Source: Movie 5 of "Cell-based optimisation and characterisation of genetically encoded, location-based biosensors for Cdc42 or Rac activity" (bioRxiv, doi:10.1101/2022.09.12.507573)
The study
The authors build and compare fluorescent sensors for the small GTPases Cdc42 and Rac. Each sensor is a fluorescent protein fused to a domain that binds the active, GTP-bound GTPase. It is designed to be diffuse in the cytosol and to move to wherever the endogenous GTPase is active.

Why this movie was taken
It applies one Cdc42 sensor, without an artificial activator, in living SUM159 human breast cancer cells. PDBu (1 µM), a phorbol ester used to induce invadopodia (actin-rich protrusions), is added during recording; "+ PDBu" is printed once it is present. Single panel, TIRF microscopy (60x), which shows mainly the part of the cell near the coverslip. The only signal is dimericTomato-WASp(CRIB), in inverted grey: darker means more sensor. No separate marker for actin, invadopodia or membrane is shown. The clock is min:s, from 00:00 to 30:00 over 181 frames (about 10 s per frame). No scale bar is visible.

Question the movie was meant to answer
How is the sensor distributed in the cell over time, before and after PDBu, and does that distribution change?

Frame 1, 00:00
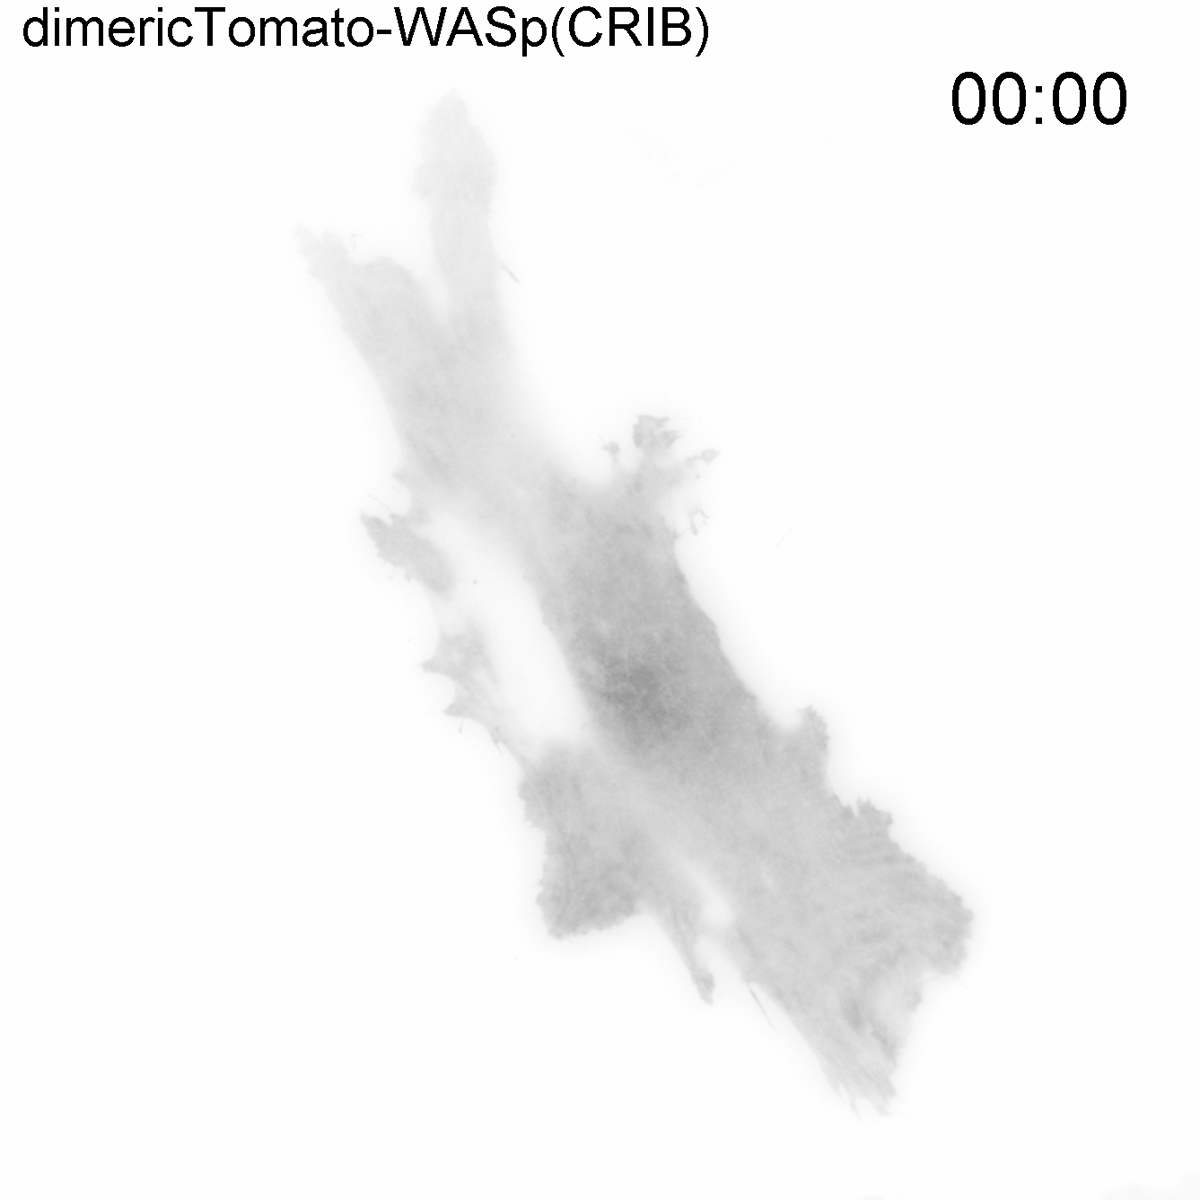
This SUM159 cell is a migratory, invasive breast cancer cell, in which the GTPase Cdc42 cycles between an inactive GDP-bound form and an active GTP-bound form, mostly at membranes. Active Cdc42 normally binds the CRIB domain of WASp-family proteins and releases their autoinhibition, so that they drive Arp2/3 to build branched actin. The sensor keeps only that CRIB domain, and pairing it through dimeric Tomato should strengthen its hold where active Cdc42 is dense. PDBu will soon mimic diacylglycerol and activate protein kinase C, which in other work leads such cells to assemble invadopodia. The test is whether endogenous Cdc42 activity then becomes concentrated enough to pull sensor out of the cytosol.

Before the drug, the cell is adherent and well spread, with long extensions at one end, broad ragged-edged lobes at the other and small irregular protrusions along its flanks. The sensor is mostly diffuse: it fills the whole footprint and is densest, with a faint mottled texture, under the central cell body, and I see no distinct spots or rings. That central density probably reflects more cytosol within the illuminated layer, or closer contact with the coverslip, so it cannot by itself be read as high Cdc42 activity. Low basal activity may still be present, hidden by unbound sensor.

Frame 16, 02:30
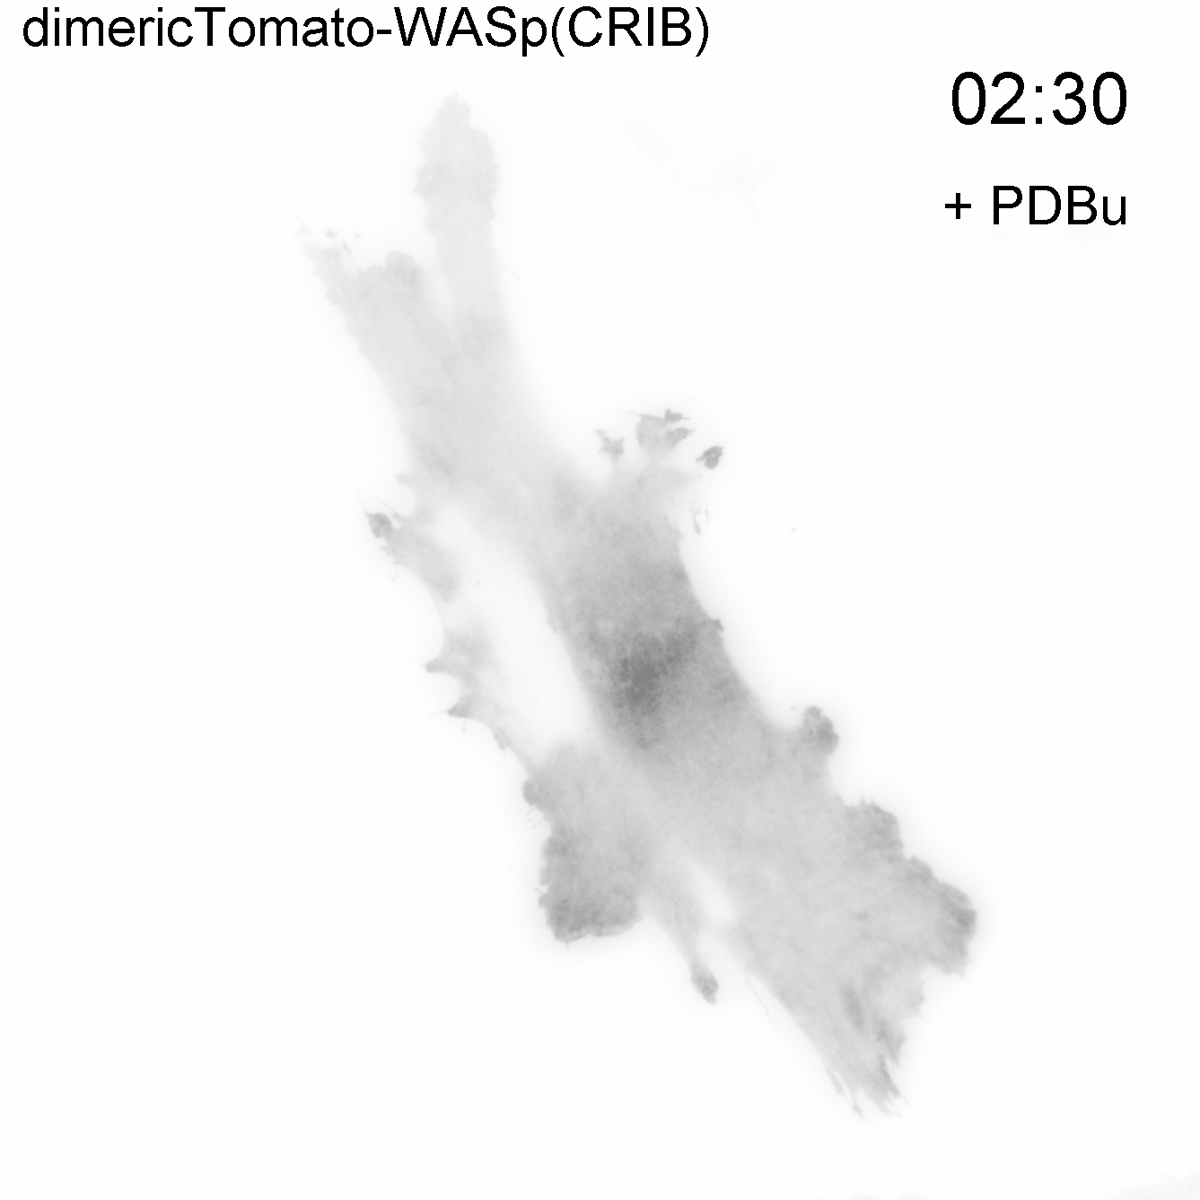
Within about a minute of PDBu arriving, the cell begins concentrating sensor at its margins and under its body, as expected if endogenous Cdc42 is being activated there. Before the drug label (01:30) the signal only fades slowly. From 01:50 the patch under the cell body darkens, and the flank tips, lobe rims and even the ends of the long extensions start to gain together; by 02:30 the flank tips and broad-lobe rims are clearly darker. The total signal near the coverslip rises by about a tenth, while the broad lobe's interior merely keeps fading at its earlier rate. This suggests that sensor is arriving from cytosol above the illuminated layer, rather than being drained sideways from the interior.

PDBu enters membranes and recruits protein kinase C directly, so a response this fast is plausible. Protein kinase C probably acts through Cdc42 exchange factors, though no such step is visible here. Some flank lobes also look fuller and rounder, so local thickening or closer contact with the coverslip could add to the signal, and the central patch remains especially ambiguous. I see no discrete spots or rings that would suggest invadopodia yet.

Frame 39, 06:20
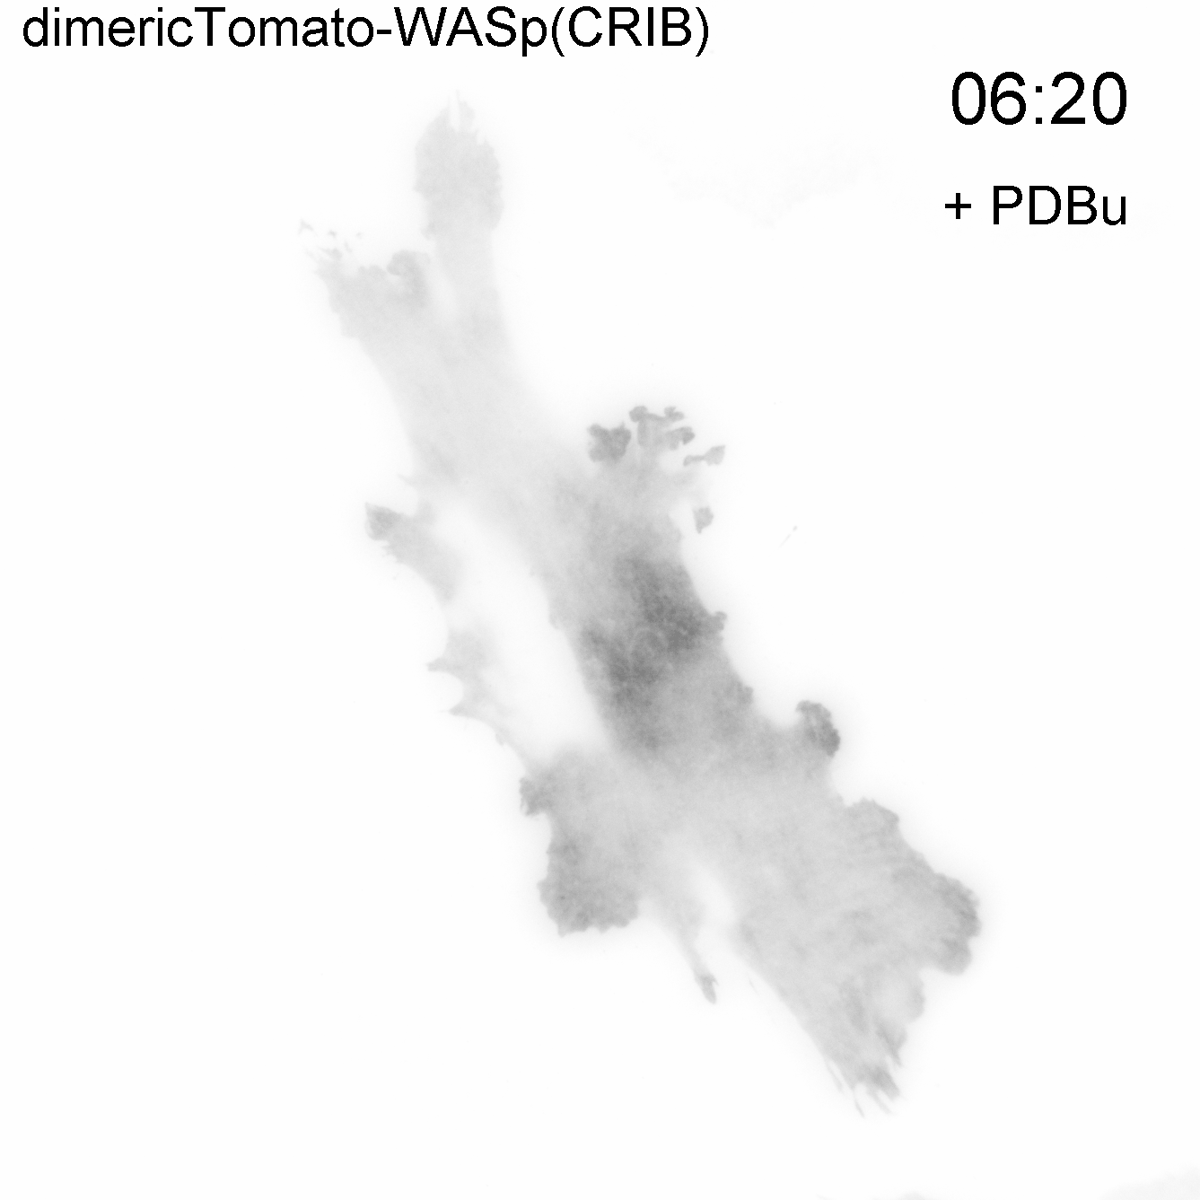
The cell's first response is broad and then narrows: nearly every margin gains sensor until about 03:20 to 04:10, including the ends of the long extensions, after which sites begin to diverge. On one flank, a small star-shaped tip fills out into a dense, scalloped lobe, while a neighbouring dark tip becomes thinner and paler. The compact knob lower on that flank keeps growing denser. The rims of the broad lobes, including the one on the opposite flank, peak near 03:30 and then fall back, whereas the small tip farther along that opposite flank holds its peak. This fits an early, widespread rise in active Cdc42 that persists only at some sites, feeding branched-actin protrusion there, but local thickness and contact with the coverslip change too, so sensor density cannot be equated with activity.

Under the cell body the dense patch extends toward the flank with the knob and, from about 05:00, is increasingly crossed by a pale, curving network. Those gaps are probably organelles or membrane folds excluding sensor, which suggests that much of the central signal is cytosol near the coverslip rather than recruited sensor. I still see no persistent spots or rings suggesting invadopodia.

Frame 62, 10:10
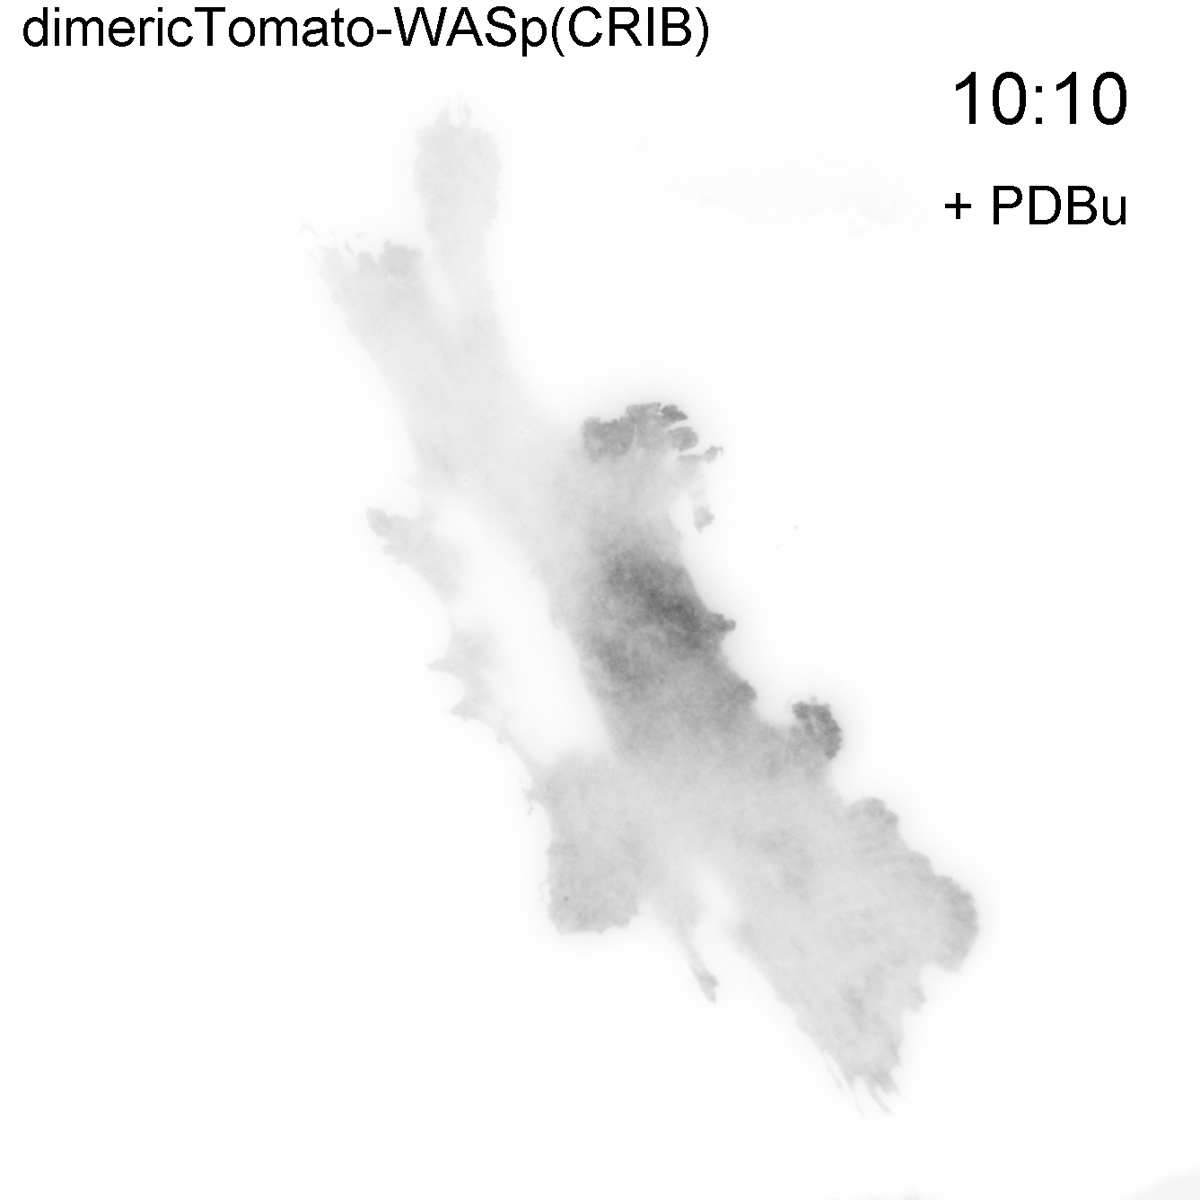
The cell now keeps sensor concentrated along one flank while the rest of its footprint fades, so the response to PDBu is becoming more local. The main change is inside the central patch: its lower part loses sensor while the part beside a small bump on that flank gains, and from about 07:30 the densest point in the cell lies there instead of under the middle of the body. The patch's curving gaps also blur, so shifting organelles or cell-coverslip contact may contribute, but a move toward the margin is what local Cdc42 activation there would produce.

Higher on the flank, the separate dark tips widen and partly merge into a scalloped lobe, consistent with active Cdc42 supporting branched-actin spreading. The knob repeatedly throws out a thin, pale fringe, most clearly around 08:20 to 08:50, probably a ruffle, and ends as a dense, granular cluster. Ruffle folding could itself raise the signal.

On the opposite side, the broad lobe pales and its dark corner tip shrinks, suggesting local recruitment has ended there. Bleaching may add to the general fading, but not to the flank's persistence. A lone dot flares in the fading lobe at 07:40 and is faint later; it could be a vesicle, and I see no array of spots or rings suggesting invadopodia.

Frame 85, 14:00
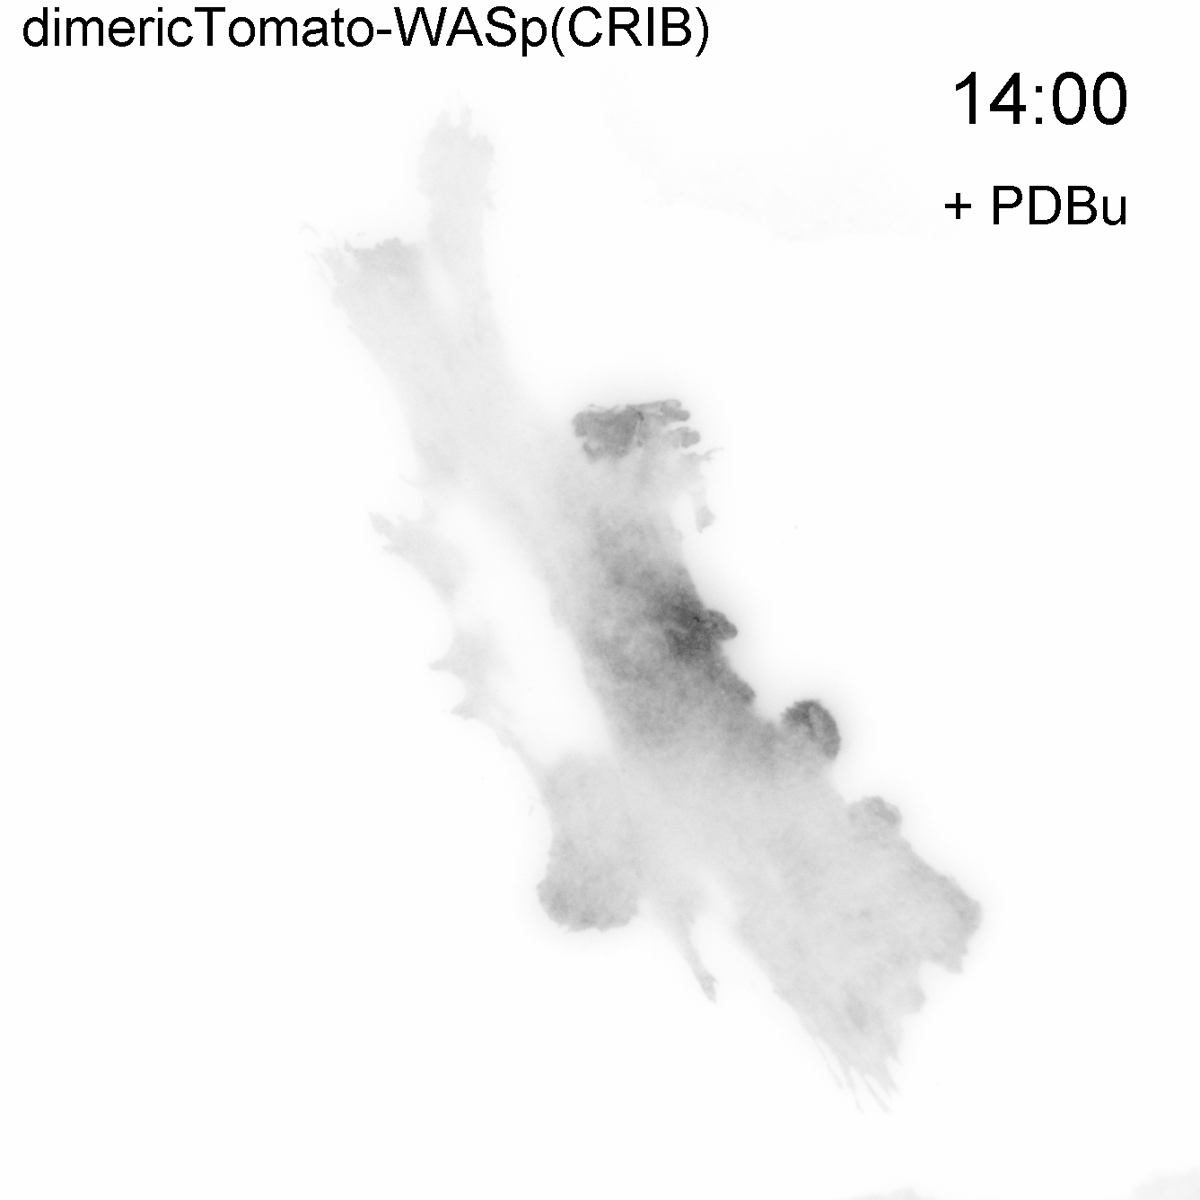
The cell keeps its PDBu response focused on the same few flank sites and cycles membrane through them rather than recruiting new ones. The knob sends out a thin, dense arc at 10:50 that breaks up by 11:30. The knob contracts to a compact, dark mass by 12:00, then refills into a smooth, rounded lobe with a dark outer rim by 14:00. Repeated extension and collapse within minutes fits ruffling driven by branched actin, with active Cdc42 probably renewed at the edge, although folded membrane would also darken that rim.

The scalloped lobe higher up consolidates, growing denser on its inner side, with a thin dark line that is probably a fold. The central patch fades toward the top and tightens against the small flank bump. This could be recruitment spreading inward from that margin, or simply thicker cytosol there. The small lobe on the opposite side rounds out without gaining much sensor, so spreading and sensor enrichment do not always go together. No rings or lasting spots suggest invadopodia yet.

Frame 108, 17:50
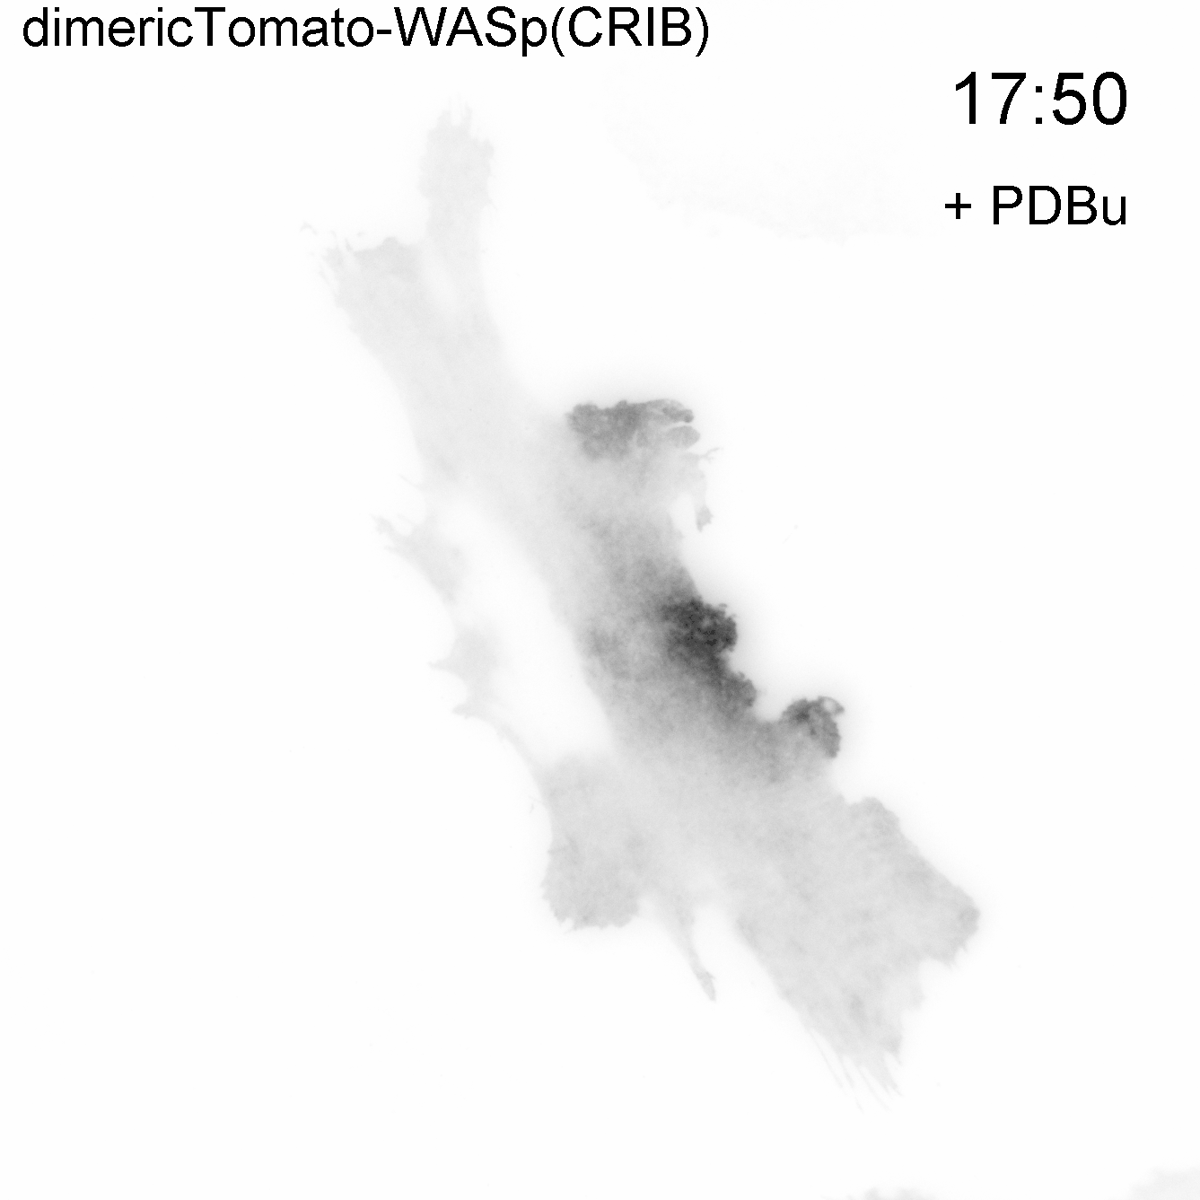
The cell widens the lead of its strongest flank site, which strengthens the case for sustained local Cdc42 activation. The small bump beside the cell body, already the densest place at 14:00, gains about a fifth more signal and broadens by 17:50 into a dense, knobbly cluster, with a scalloped dark band running down the margin below it. The rest of the central patch pales over the same minutes. A local gain against general fading cannot be bleaching and supports the earlier idea of recruitment at this margin, although heaped or folded membrane could contribute.

The knob next to it loses its smooth rim, puts out brief thin arcs around 15:10 and 16:10, and ends with a looped fringe, so ruffling probably continues there. Elsewhere, the tip of one long extension and the rounded lobe opposite lose sensor while largely keeping their outlines, consistent with recruitment ending before protrusions retract. The cluster is granular, with small pale gaps, but I cannot resolve lasting spots or rings that would identify invadopodia.

